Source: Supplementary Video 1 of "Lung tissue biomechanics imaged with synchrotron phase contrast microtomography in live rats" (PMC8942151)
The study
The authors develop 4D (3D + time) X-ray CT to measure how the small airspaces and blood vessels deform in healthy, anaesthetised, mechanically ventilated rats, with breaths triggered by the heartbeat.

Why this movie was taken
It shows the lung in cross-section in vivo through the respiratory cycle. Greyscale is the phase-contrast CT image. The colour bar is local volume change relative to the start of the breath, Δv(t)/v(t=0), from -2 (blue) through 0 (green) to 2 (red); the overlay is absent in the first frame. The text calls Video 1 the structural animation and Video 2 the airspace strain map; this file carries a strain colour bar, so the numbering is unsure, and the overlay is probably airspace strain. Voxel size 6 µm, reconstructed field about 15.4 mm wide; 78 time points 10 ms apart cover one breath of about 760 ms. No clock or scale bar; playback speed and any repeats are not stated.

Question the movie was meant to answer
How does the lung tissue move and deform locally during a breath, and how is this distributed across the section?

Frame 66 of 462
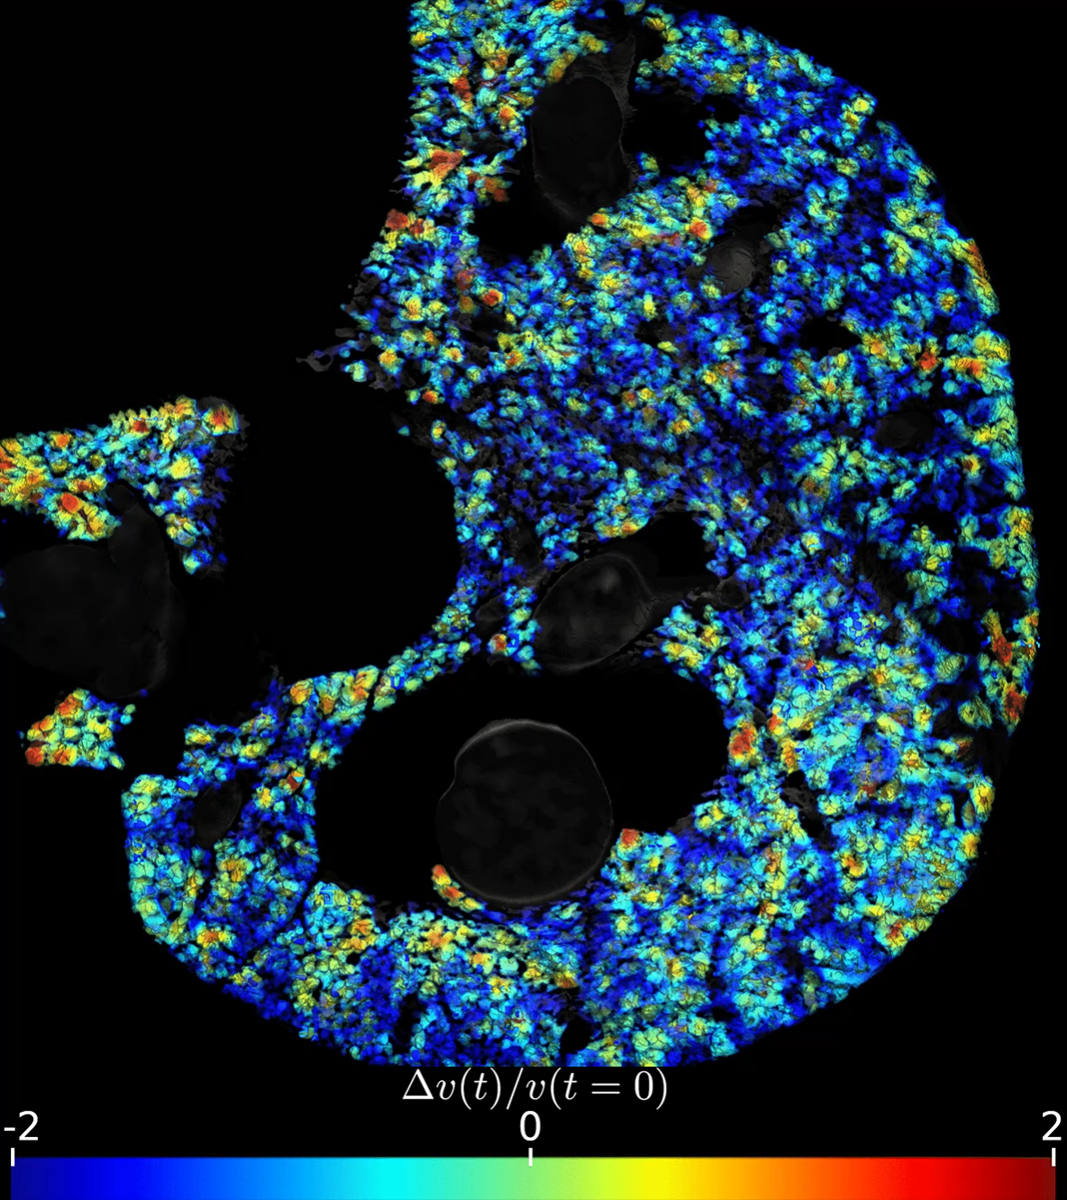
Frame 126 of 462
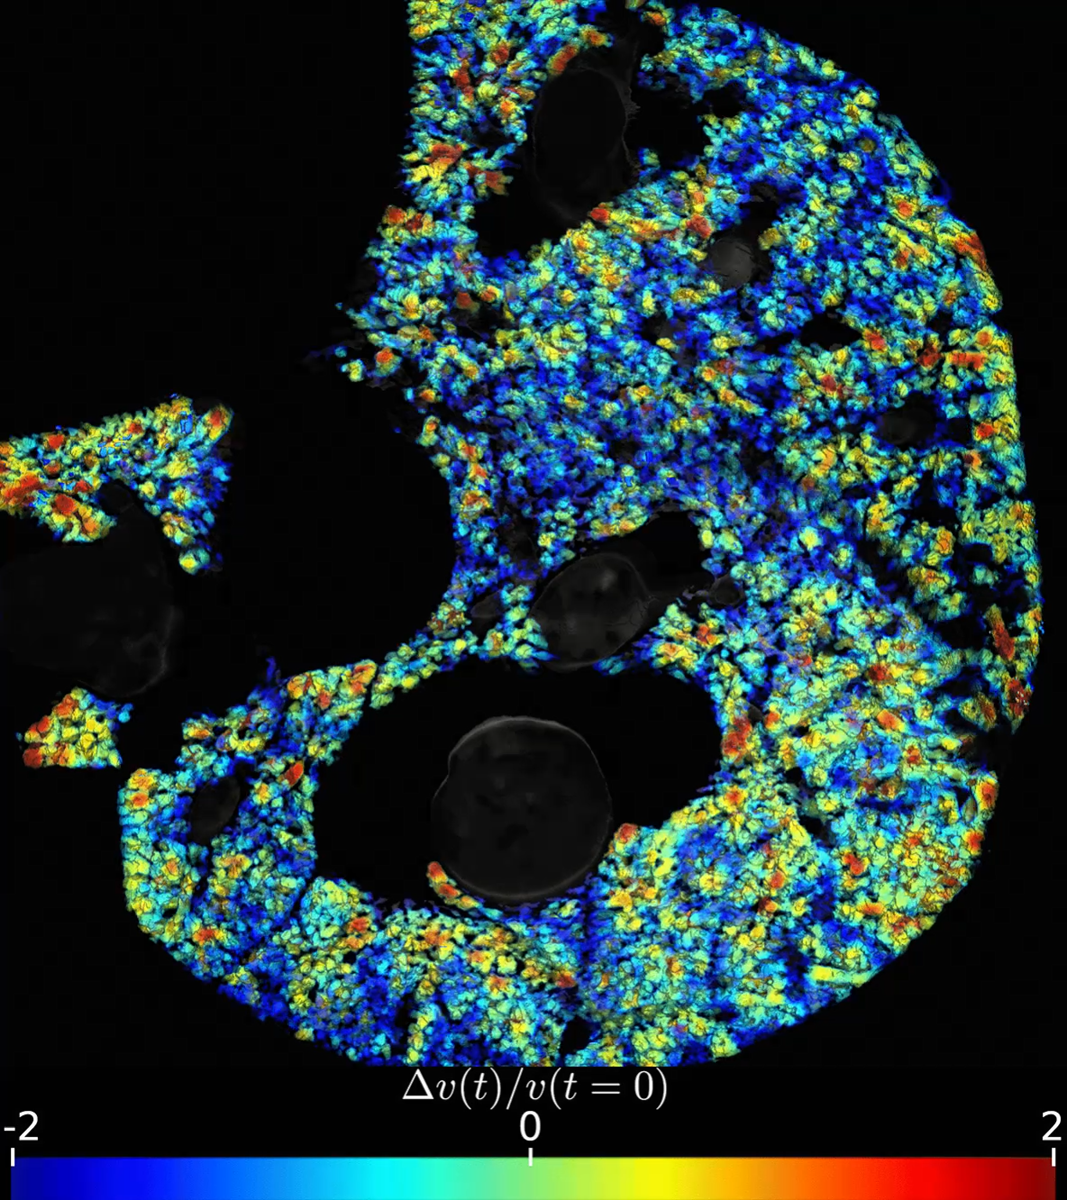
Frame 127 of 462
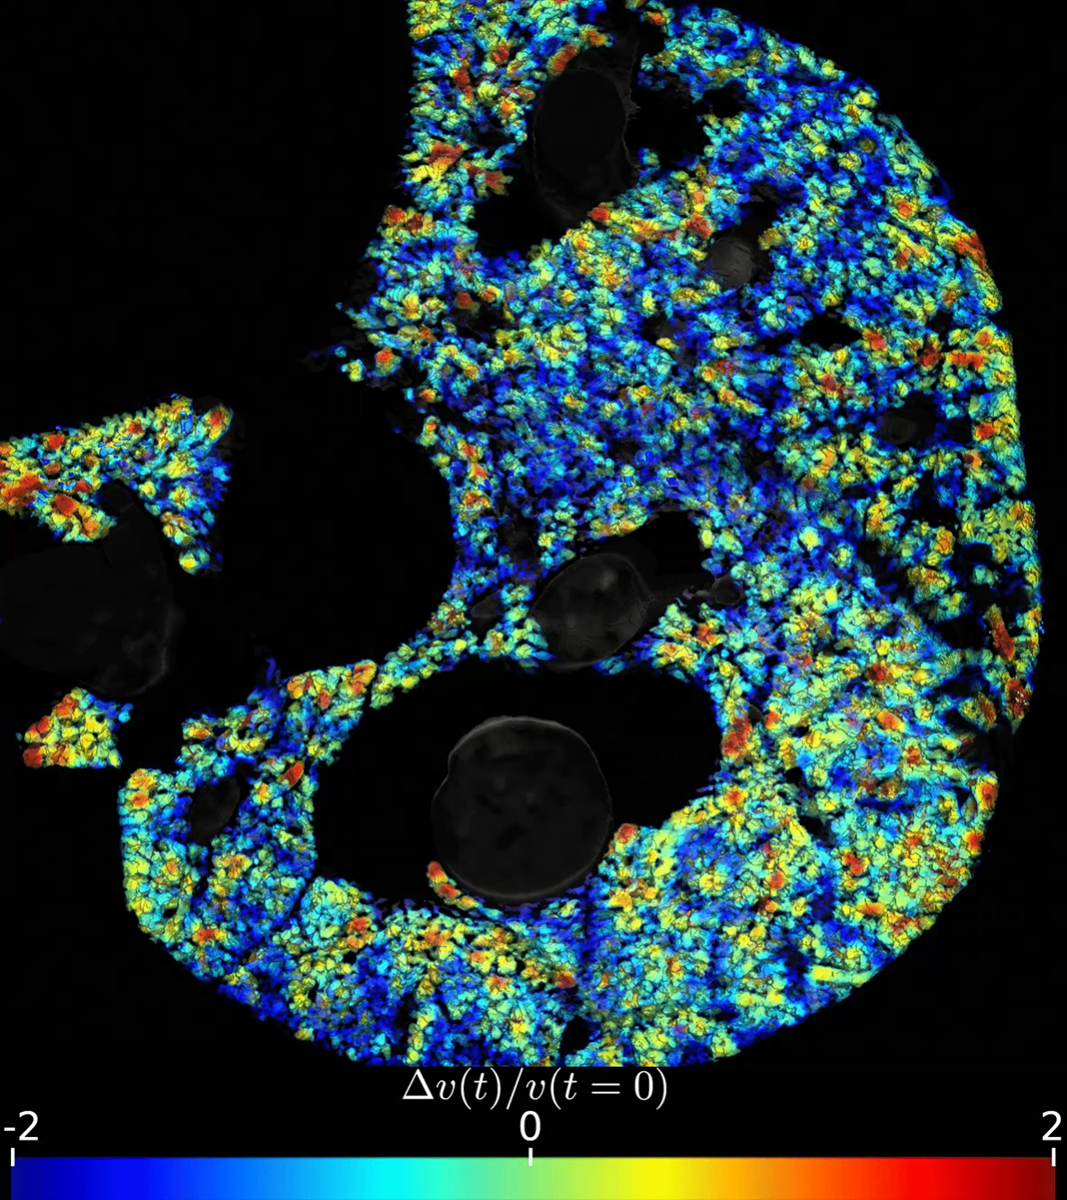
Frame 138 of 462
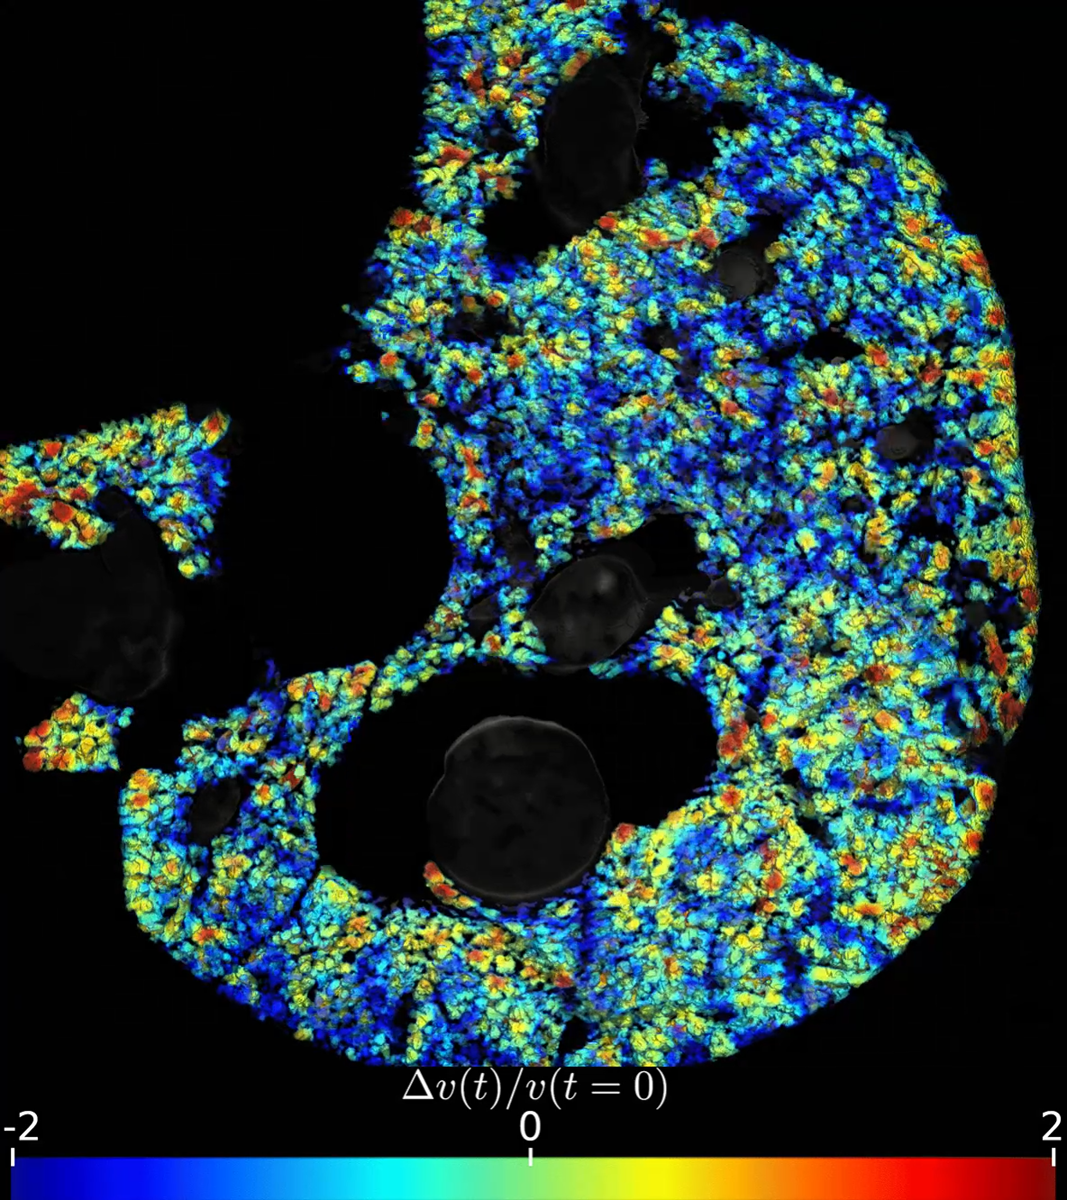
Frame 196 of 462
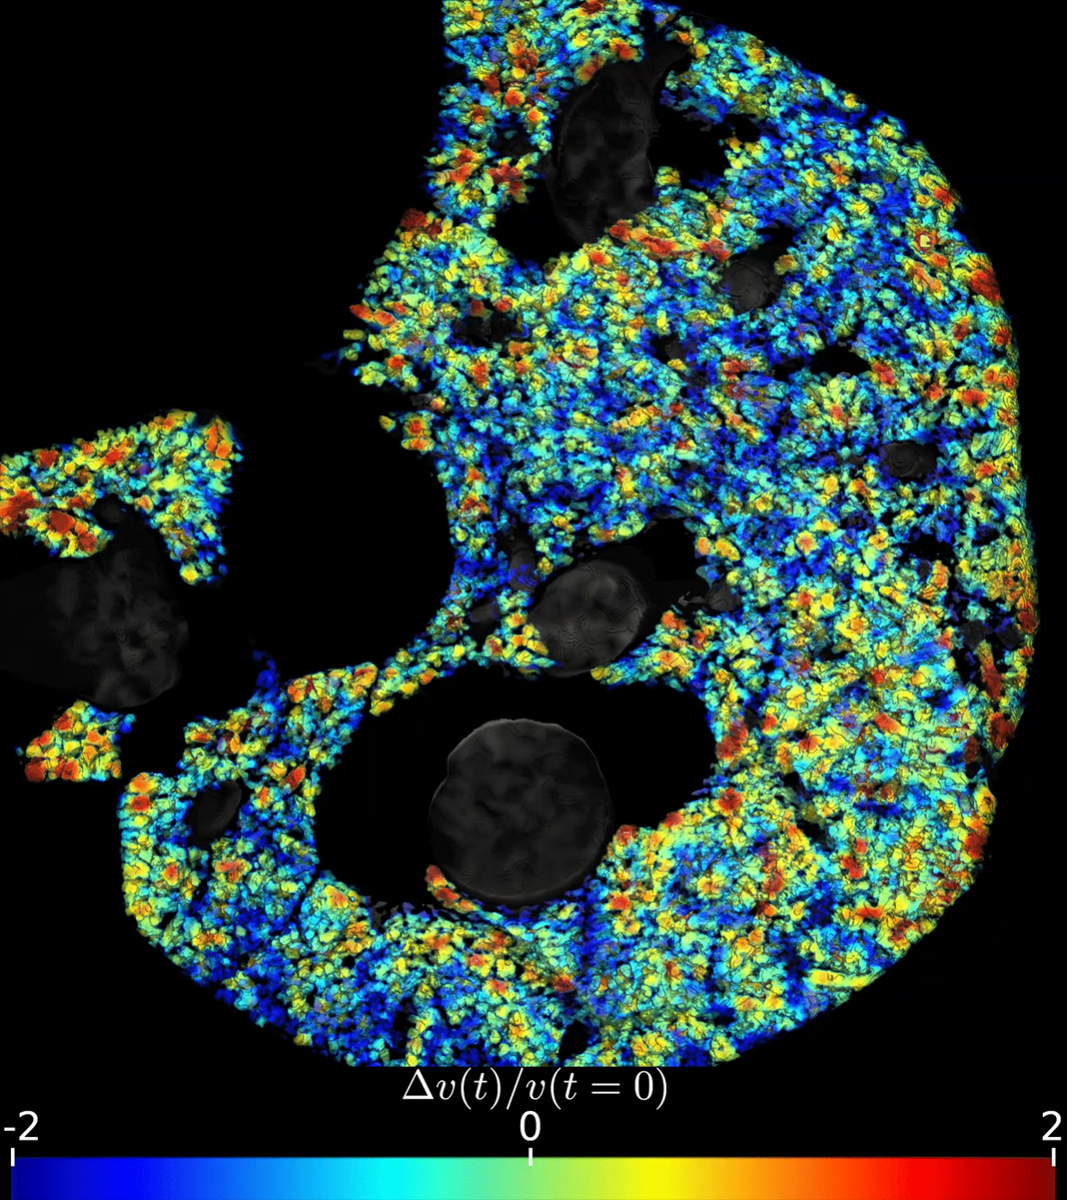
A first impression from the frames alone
A central band is low whenever the heart is contracted, in inspiration and in expiration. The band stays low and partly unmapped through the first contraction (frames 66-127), fills in after the heart refills (138-254), then empties early as the heart contracts again (276-336). Low strain thus coincides with small heart size in opposite phases of the breath, which slow airways do not predict. Possible causes are lateral narrowing of tissue stretched toward the heart, tethering along the fissure, or different airspaces crossing the plane. The band also stays low at the end with the heart full, so cardiac phase acts at most on top of inflation.

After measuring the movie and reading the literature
Heart-linked low-strain lung band mostly not cardiac
In one rat and one breath, a strip of lung between the heart, a bronchus and the fissure looks poorly inflated at both heart contractions, but the same tissue, compared at similar inflation with a smaller and a fuller heart, does not read higher when the heart is full, so the pattern is explained mostly by breaths locked to the heartbeat, tissue crossing the picture and the colour display.

What cannot be tested comes first: this is one rat, one averaged breath, two contractions and one plane, with no 3D data and no other trigger phase.

The lung between heart, bronchus and fissure does look poorly inflated at 2 of 2 contractions. Band strain is 0.048, 0.099 and 0.042 at the first contraction, plateau and second contraction, about 0.48, 0.71 and 0.46 of the whole section. Fig 2C prints this contrast without comment, and gives a 0 to 0.5 scale, so blue means little change. The band is low throughout, and remains half-covered with the heart full at the end.

Heart size and inflation are tied together, because breaths are triggered by the heartbeat with two beats per breath. At whole-section strain of 0.10 the band reads 0.048 on inspiration and 0.046 on expiration. The plane also shows different tissue: the band matches between contractions (0.95) but not between contraction and plateau (0.39).

I therefore matched band tissue in the CT movie at times of near-equal inflation but different heart size. In 6 of 6 pairs the fuller heart did not give higher strain. The closest pair, t7 and t64, changed by -0.001 (6 of 11 patches up). Others fell, some clearly, which fits map drift or hysteresis and is itself unexplained. As the heart refilled late in the breath, mean band strain fell in 4 of 4 pairs, although 3 of 4 intervals include zero and 3-4 of 9-10 patches rose. In the one pair with good controls, t60 to t67, the band fell by 0.009, the lower lobe by 0.011 and dorsal lung by 0.010. The fixed-window rise from 0.029 to 0.038 is thus not shown by matched tissue.

The display adds a floor: at t76 tissue is back in place, yet the band shows 0.048, while the paper's own region curve returns near zero. Hidden negatives or registration drift would both do this.

Evidence for the heart: adding heart edge raises the fixed-window fit from 0.88 to 0.98, frame-to-frame tracking shows band stretch at contraction, and from t18 to t37 10 of 11 band patches rose, by 0.025 against 0.015 in the lower lobe. The excess nearly vanishes from t16 and reverses from t20, and the stretch is absent in matched tissue (0.996).

Seen: the dip, plane crossing and phase locking. Untested: why the band is low, and axial strain. The nearest known result is heart-driven expansion of nearby mouse lung (PMC5862895); nothing here is established beyond it.

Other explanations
1) Real stretch toward the heart with shortening elsewhere (about 12%). For: frame-to-frame tracking gives vertical band stretch 1.08-1.10 at both contractions and about 1.00 at t36-42; band gain in t18 to t37 (10 of 11 patches). Against: for matched tissue t18 to t37 the vertical ratio is 0.996 and area 1.007±0.006; plateau to second contraction, the band falls 0.027, less than the lower lobe, 0.039; no rise with heart size at equal inflation in 6 of 6 pairs. The axial component is not visible in one section. 2) Registration error near the fissure in a 1.2 mm slab, pairwise displacements accumulated (about 25%, can coexist). For: displayed map does not return to zero although tissue does; strain at equal inflation is lower late in the breath in band, ventral and dorsal lung. Against: lower-lobe map and in-plane area follow a similar time course. 3) Slow filling (about 10%). For: band low on inspiration. Against: also low on expiration (0.029 at t58, 0.044 at t9 at similar whole-section strain). 4) CT brightness cannot decide: -0.3±2.9 levels in matched band tissue t18 to t37, where a 3% change predicts under 1 (inference).

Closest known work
PMC5862895 (opened, a check, passages read): synchrotron 4D-CT in ventilated mice; the heartbeat expands and displaces lung near the heart, in places about as much as ventilation. Same: heart-driven regional expansion. Differs: heart and ventilator separated, coarser, no low band at a fissure. Left as new: nothing established; only the unproved possibility that contraction limits inflation of this band. PMC8942151 (source, opened). PMC13156363 (opened): review, no band. PMC11434049 and PMC3938435: search openings only.

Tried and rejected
Dense optical flow accumulated to t0 lost correspondence by t8 (band 0.08). Integrated in-plane strain suggested band stretch, not reproduced in matched tissue. Bronchus area segmentation returned zeros. Grey level too noisy. A first matched comparison used overlapping patches (t57 to t67 -0.006, 44% of 41 rising; t18 to t37 +0.030 against +0.013); it overstated sample size, lacked lower and dorsal controls for t57 to t67, and was replaced by a check. In it ventral lung gained more than the band (+0.042, n=17). Ventral controls are poor in most pairs; two second-refill pairs show a ventral rise on 4 patches only. ROI edges were chosen by eye.

